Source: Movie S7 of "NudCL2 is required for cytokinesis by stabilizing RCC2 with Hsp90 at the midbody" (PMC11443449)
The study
The authors study the protein NudCL2, a co-chaperone of Hsp90, in dividing human cells. They use knockout lines, and an auxin-inducible degron (AID) that lets them remove the protein quickly at a chosen stage of division.

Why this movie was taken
It belongs to the NudCL2 degron experiment. NudCL2 knockout HEK-293 cells stably express OsTIR1 and NudCL2-mAID; adding auxin triggers breakdown of the tagged protein. Cells were synchronised by thymidine-nocodazole block, released for about 30 min to reach anaphase, then left untreated (mock) or given auxin. Movies S7 and S8 are cited together for this experiment; by file order S7 is probably the mock control, but no label confirms this. Single panel: grey is transmitted light (DIC), blue is DNA stained with Hoechst 33342. The printed clock is hours:min, counted from auxin and Hoechst addition (for mock, presumably the equivalent time). 23 frames, 5 min apart, from 00:15 to 02:05. No scale bar is visible in the frames supplied.

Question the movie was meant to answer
How does cell division proceed from anaphase onward in this condition, and what is its outcome?

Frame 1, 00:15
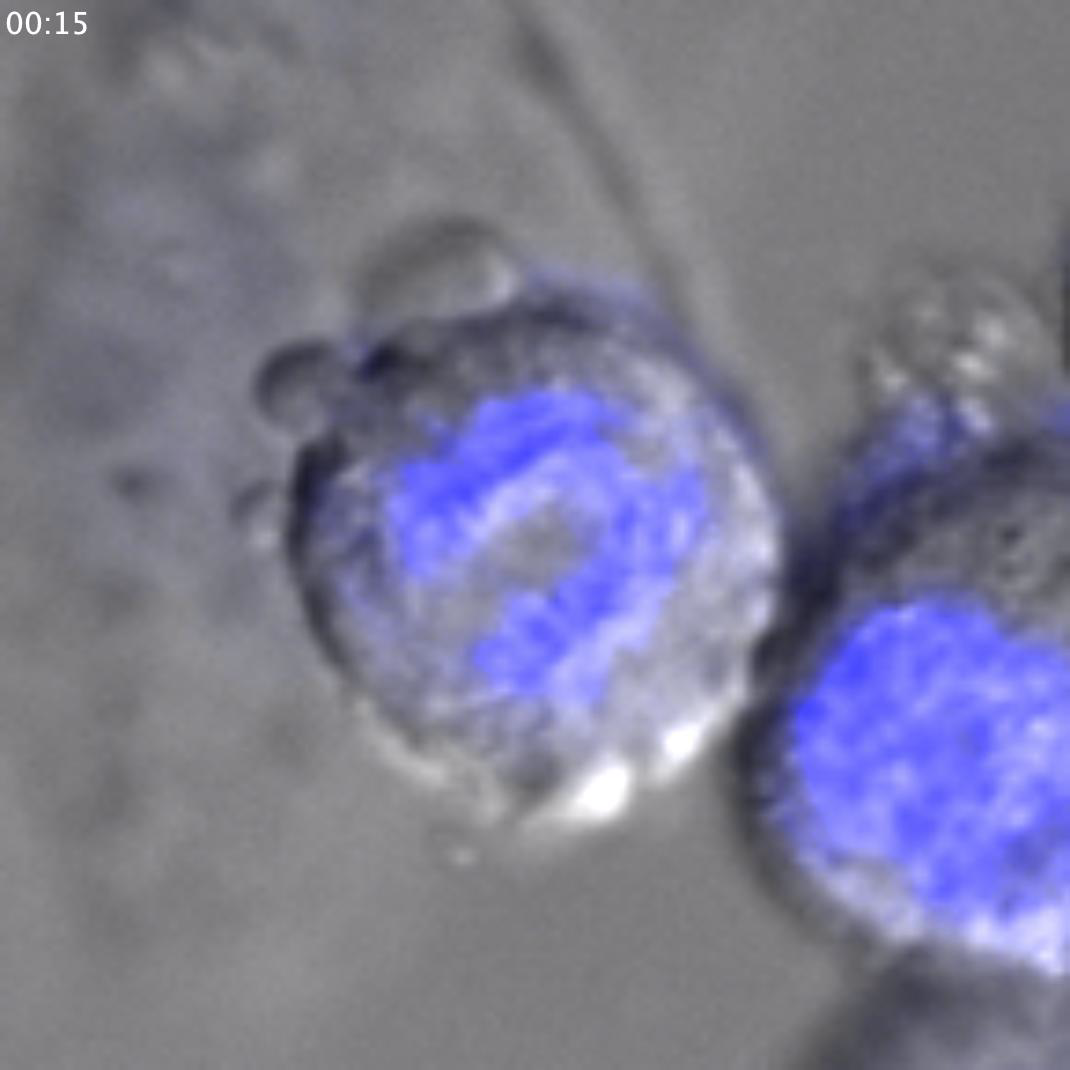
The system is a human HEK-293 cell leaving mitosis. In normal anaphase, separase cuts cohesin and spindle microtubules pull the sister chromatids apart. The central spindle and RhoA then position an actomyosin ring that cleaves the cell between the two DNA sets, and a midbody bridge persists until abscission. The experiment asks whether NudCL2, an Hsp90 co-chaperone, is needed for these late steps. Degrading it only after nocodazole release aims to spare earlier mitosis. If this is the mock control, NudCL2-mAID should still be present, but the movie does not show the protein itself.

The central cell is still rounded and appears to be in early anaphase: Hoechst marks two roughly parallel chromosome bands with a DNA-poor gap between them. The bands still meet at one end, making a horseshoe. This could be incomplete separation, trailing chromatin or a tilted spindle seen in projection; a ring-like prometaphase arrangement is also possible from one frame. No cleavage furrow has formed, so cytokinesis has not visibly begun. Membrane blebs bulge from the cortex beyond one band, near the presumed pole, where in other dividing cells they release contractile pressure. The neighbour holds one broad DNA mass, whose stage is unclear.

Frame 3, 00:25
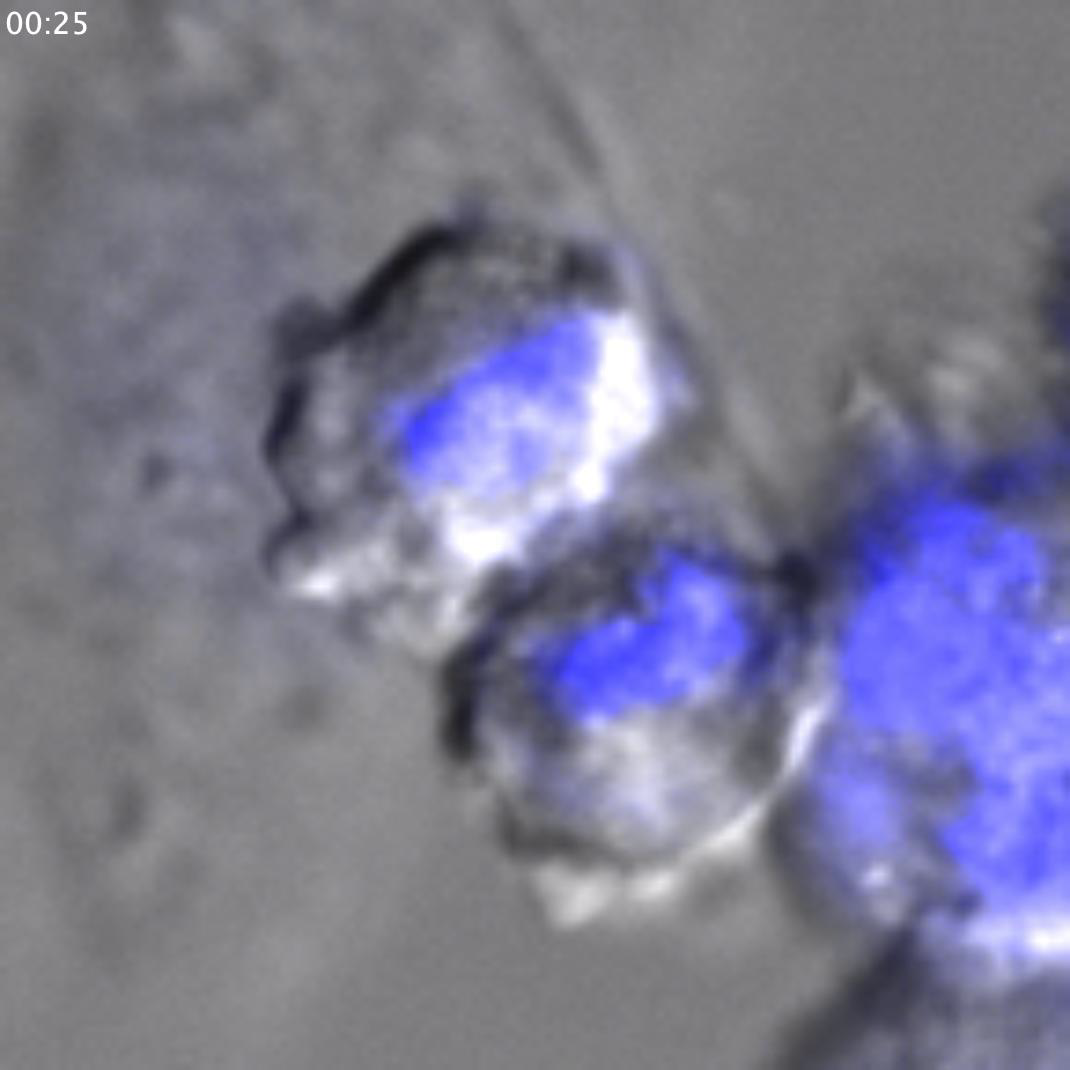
The cell has finished pulling its chromosomes apart and has cleaved into two lobes, so the daughters may now be joined only by a narrow bridge. The order fits anaphase followed by cytokinesis. By 00:20 the two Hoechst-stained sets lay about 45% farther apart than the bands at 00:15 as the cell lengthened, with a shallow waist and blebs at one pole. By 00:25 a deep furrow separated the lobes while the sets moved about another fifth apart, so segregation was slowing but still under way as the cell cleaved. Spindle elongation probably drove most of the separation, and RhoA-dependent actomyosin contraction the cleavage, with the blebs venting pressure where the polar cortex is softer.

The horseshoe at 00:15 was therefore early anaphase, not a prometaphase ring; its joined end has resolved, with no obvious DNA bridge left between the sets. Each daughter holds one compact DNA mass, as in telophase. Furrowing has clearly not been blocked, but abscission, which usually takes much longer in human cells, cannot be judged yet. The neighbour still shows a broad DNA mass and no division.

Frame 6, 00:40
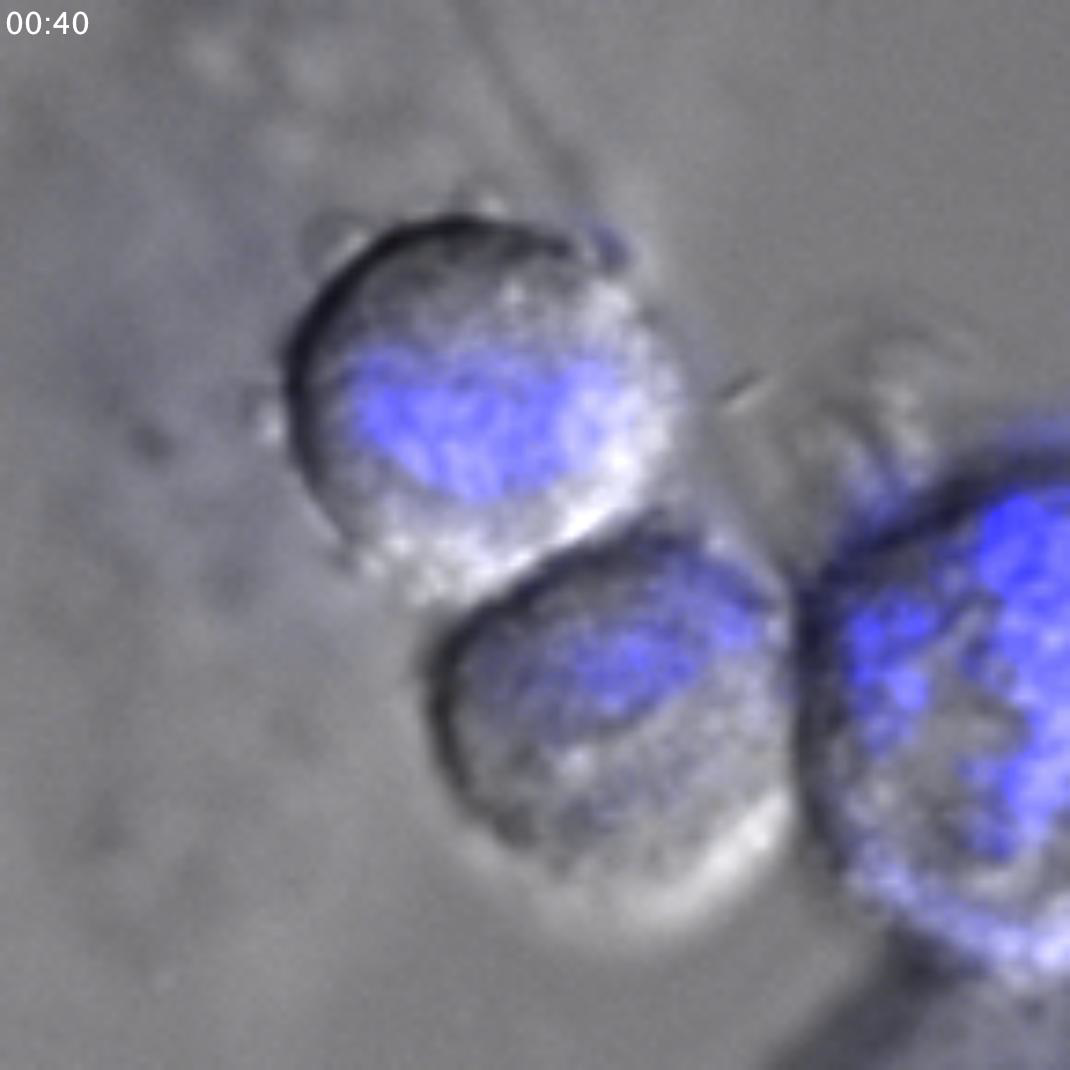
The daughters are passing from telophase toward early G1: their cortex is calming, and their chromatin may be starting to loosen. The large polar blebs are gone by 00:30, and both cells become smooth and round with only small blebs left, as expected when furrowing ends and contractile pressure falls. In the daughter farther from the neighbour, the Hoechst-stained DNA spreads by about a fifth in area from 00:30 to 00:40 at nearly unchanged brightness. That is what decondensation would give as Cdk1 substrates are dephosphorylated and nuclear envelopes re-form. In the neighbour-side daughter the DNA instead pales by more than a quarter with little change in size, which looks more like drifting out of the focal plane. Decondensation is therefore only suggested, and no envelope is marked. The daughters stay pressed together with no sign of furrow regression; any midbody bridge is hidden at their contact, so abscission remains unresolved.

The neighbour's broad DNA mass resolves from 00:35 into clumps around a DNA-poor centre, inside a now clearly rounded outline. It is probably still mitotic, perhaps a prometaphase ring lagging after nocodazole release; early anaphase cannot be excluded because the frame edge cuts it off.

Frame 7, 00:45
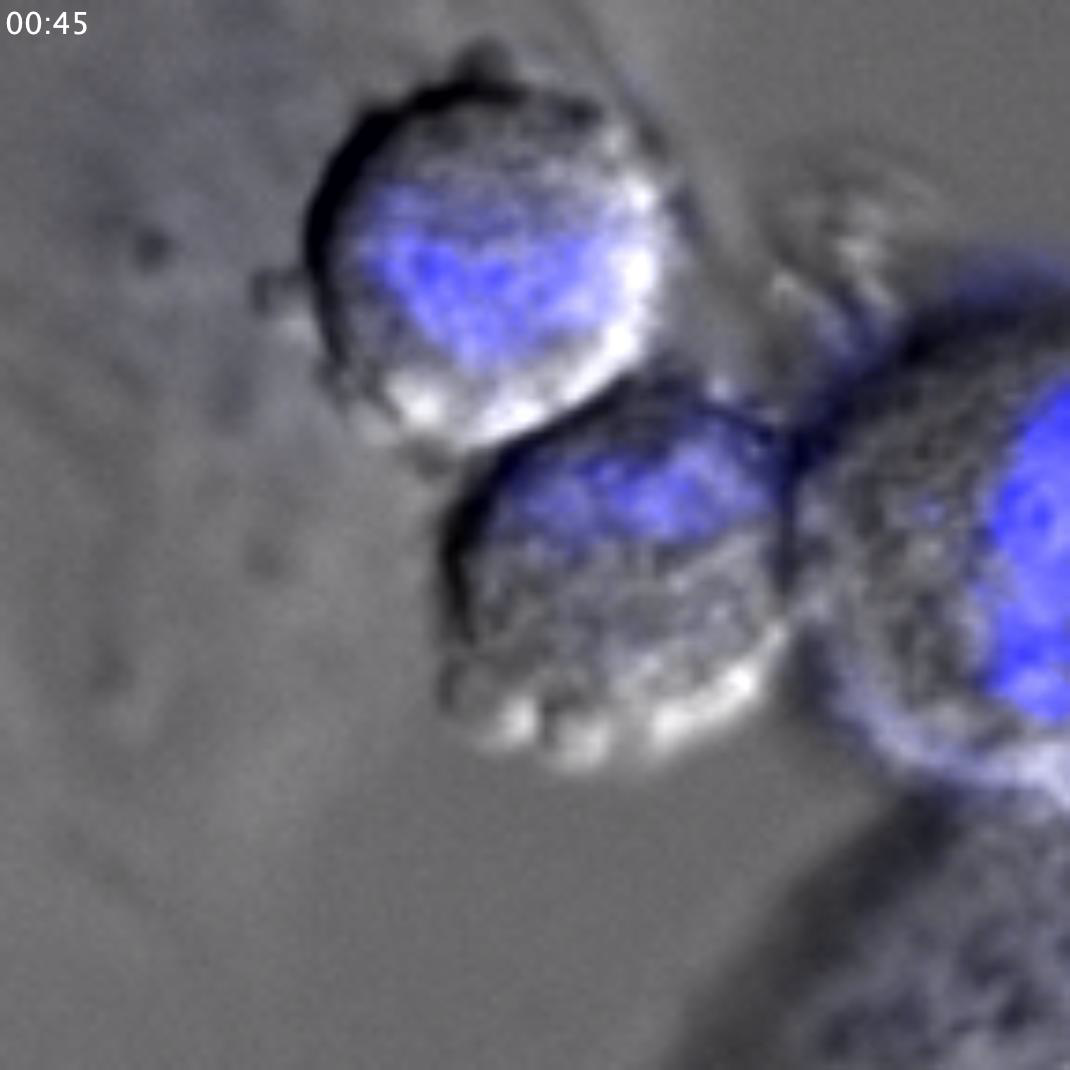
The daughters remain separate and still look like telophase or very early G1 cells, while the neighbour seems to be gathering its chromosomes. Both daughters moved along with their surroundings, so this is field drift, not migration. Their contact holds with no furrow regression, and abscission is still hidden. The daughter farther from the neighbour keeps a broad chromatin mass, now notched on the side facing away from its sister, perhaps where the centrosome sat at the spindle pole. The other daughter's DNA looks patchier and crisper rather than more diffuse as the focus sharpens, which supports reading its paling at 00:40 as blur. Small blebs reappear at that daughter's far pole and a few persist on its sister, so neither cortex has fully quietened.

In the neighbour, the DNA clumps nearest the daughters are gone, leaving one dense mass and a small speck. Chromosomes in a prometaphase ring may be congressing toward a plate, though the focus change and frame edge leave this uncertain.

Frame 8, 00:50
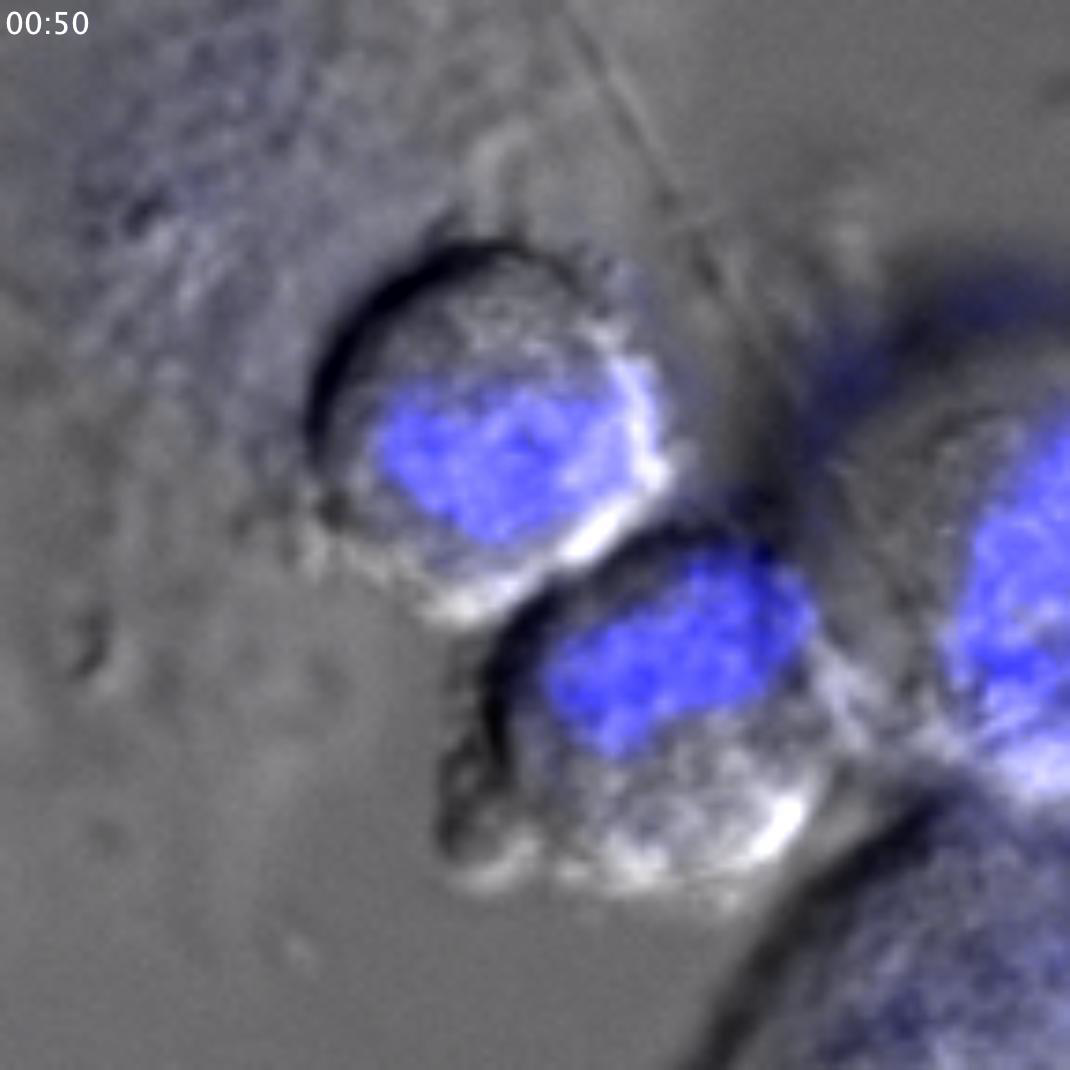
The daughters are probably rebuilding their nuclei, and cytokinesis is holding. In each, Hoechst now marks one broad, continuous mass rather than the patchy DNA seen in the neighbour-side daughter at 00:45. Both masses brightened together within five minutes as the focal plane shifted, so this is more likely better focus than new chromatin compaction. The masses' breadth fits late telophase or early G1, but no envelope is visible.

The neighbour-side daughter's DNA sits in the sister-facing half of its cell, as it has since 00:25. The outer daughter's DNA lay near the middle of its cell until 00:45 and is now slightly off-centre toward its sister. In other human cells, nuclei often shift back toward the midbody once the anaphase spindle disassembles, which could explain this small move, though the new focal plane could also produce it. The pair drifted with the field and stays pressed together, hiding any bridge. The neighbour-side daughter keeps one prominent bleb on its flank, so its cortex is still locally active.

The neighbour's DNA again looks broad with a curved edge, which weakens my suggestion at 00:45 of congression toward a plate; its stage remains uncertain.

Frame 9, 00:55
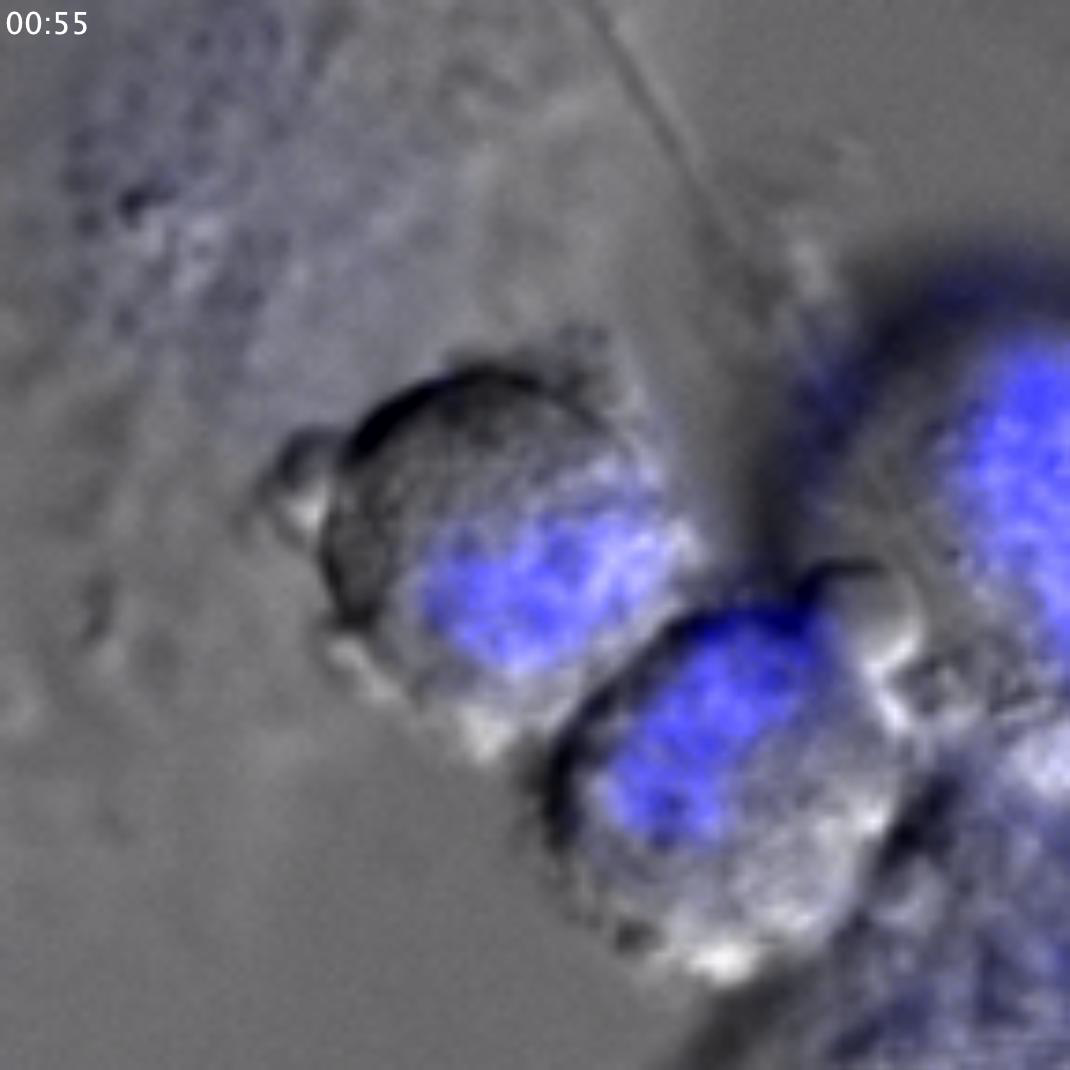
The daughters' cortices are still contractile well after furrowing, while the division itself holds. The bleb on the neighbour-side daughter's flank has gone, and a larger, smooth one now bulges where that cell meets the neighbour, most likely from the daughter itself. The other daughter, smooth there five minutes ago, has a new bleb on its outer flank. In other cells, blebs form where membrane detaches from cortical actin and retract within a minute or two as actomyosin reassembles beneath them, so these are probably separate short-lived events. My 00:40 reading of a calming cortex was premature.

The two chromatin masses have moved closer together, by about a fifth in five minutes, while the cells themselves barely approached. Each now sits nearer the shared border, most clearly in the outer daughter, so its shift toward its sister has continued. Loss of the anaphase spindle's outward pull, or pulling toward the midbody, could do this; the pair has also pivoted and refocused, so tilt may add to it. The outer daughter's DNA is again notched on the side away from its sister and looks patchier, but such texture has varied with focus, so it does not establish decondensation. The pair remains in contact, with no furrow regression; abscission is still hidden. The neighbour remains undivided.

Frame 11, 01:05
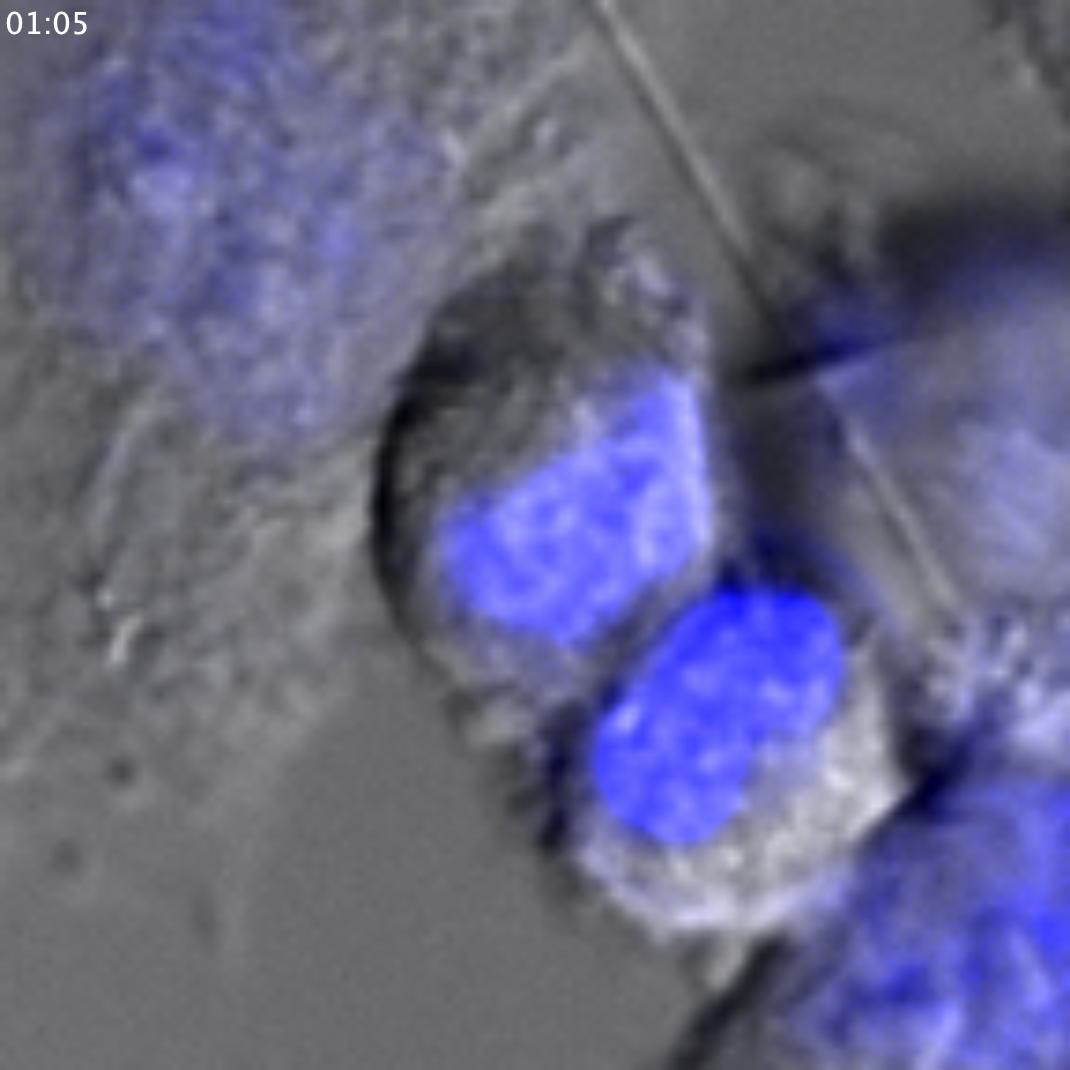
The daughters now look like early G1 cells: their nuclei are taking on interphase form and their cortices have quietened. By 01:00 Hoechst marks a fuller, sharper-edged mass in each. The neighbour-side daughter's is a smooth oval and the outer one's is broad and angular, its notch largely filled. Both keep this form at 01:05. Re-formed envelopes importing proteins, which swells the nucleus as chromatin loosens, would explain this. However, the step was abrupt and came as surrounding flat interphase nuclei entered focus, so a lower focal plane probably exaggerates the growth.

The large blebs are gone in both frames, and the cells look less round: the outer daughter is elongated and its sister is angular against the adjoining cell. This fits falling mitotic cortical tension and the start of re-adhesion, though the lower plane may also reveal more attached regions. The daughters stay separate, with no furrow regression; abscission remains hidden. The neighbour's DNA has faded, most likely from defocus, so its stage cannot be read.

